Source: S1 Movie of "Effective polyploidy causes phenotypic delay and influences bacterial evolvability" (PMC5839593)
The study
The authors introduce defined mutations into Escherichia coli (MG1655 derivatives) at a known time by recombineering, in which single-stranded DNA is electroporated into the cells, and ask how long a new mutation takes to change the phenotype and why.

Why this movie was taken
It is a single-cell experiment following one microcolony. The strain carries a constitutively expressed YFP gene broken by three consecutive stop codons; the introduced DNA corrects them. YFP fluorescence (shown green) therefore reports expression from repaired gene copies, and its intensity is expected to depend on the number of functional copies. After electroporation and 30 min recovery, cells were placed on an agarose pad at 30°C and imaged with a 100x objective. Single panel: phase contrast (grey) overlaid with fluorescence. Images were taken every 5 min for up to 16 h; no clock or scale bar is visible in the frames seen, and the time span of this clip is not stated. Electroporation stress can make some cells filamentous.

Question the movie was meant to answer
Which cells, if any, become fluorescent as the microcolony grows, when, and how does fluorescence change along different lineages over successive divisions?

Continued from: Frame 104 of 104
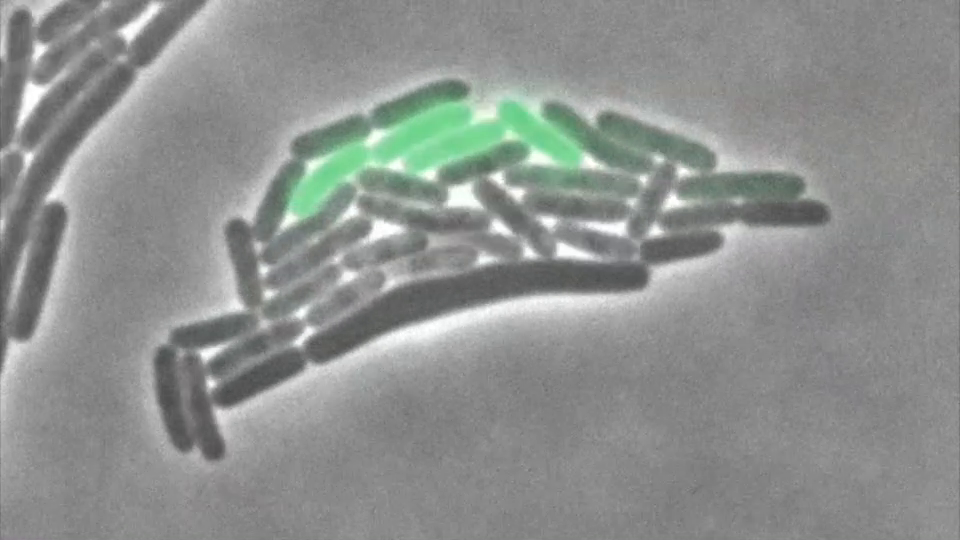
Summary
Recombineering probably edited one strand in one of several chromosome copies, so replication and division had to sort it out. Nearly every image is shown twice, leaving about 50 distinct images; at one per 5 min the clip spans about 4 h. The founder elongated slowly, over a fifth by frame 20 (about 45 min, a doubling time near two and a half hours), and showed its first septum by frame 33. YFP was first clear in one granddaughter at frame 47 (about 110 min), after a trace in the image before. This branch brightened, but at each division up to that seen at frame 70, one product stayed dark or later faded. Only at the division seen at frame 87 did both products stay bright, giving four bright cells by frame 99; later divisions came every 25–40 min. The faded cousins probably carried stable YFP from a mixed mother, diluted as they grew: their signal fell about as fast as their length rose. Meanwhile, the founder's other daughter became a non-fluorescent filament that widened and cut off normal-sized cells by frames 91 and 104. Growth along the chains buckled them into a packed colony.

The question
The movie answers this partly. It clearly shows that one branch becomes fluorescent after the founder's second division (frame 47), brightens (60–70) and ends as four bright cells among many dark ones (104). Sisters diverge through frame 79, and their fading relatives show no renewed rise. From frame 87 both products stay bright through another full division (99). This supports a repaired copy being sorted out of a mixed, polyploid ancestor over several generations, with protein outlasting the gene in sister branches. Gene copies were never seen. The brightest cells sit at the display ceiling from about frame 72, so equality among them cannot be measured. One colony cannot establish the usual delay or exclude contributions from slow YFP synthesis and maturation.

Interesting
First, one of the founder's daughters filamented while its sister's line divided normally. The unrelated family also contains a long cell, partly out of view, that stayed undivided until after frame 99. Damage or delayed chromosome segregation may be shared unequally at division. I am sure of the founder's case, not the cause. SOS, nucleoid and FtsZ reporters, with unpulsed controls, would test it.

Second, the filament cut normal-sized cells from both ends while its elongation nearly stalled and its middle grew nearly a third wider than at frame 60. Uropathogenic *E. coli* filaments also mostly divide near their ends [PMC9233674]. Division machinery may recover at the ends before elongation does, with growth diverted into girth. The cuts and the widening are clear, but the mechanism is a guess. Tracking Min, FtsZ, MreB and nucleoids, and following the released cells' growth, would test it.

Third, YFP probably lingers for generations in cells lacking a repaired gene, so cells could briefly show a phenotype they cannot pass on. In the outermost fading pair, total YFP stayed nearly constant from frame 87 to 99 while length doubled, as expected for dilution alone. I am fairly confident, but low expression offset by bleaching remains possible. Labelling the locus, blocking new YFP synthesis or using a short-lived YFP would separate these.

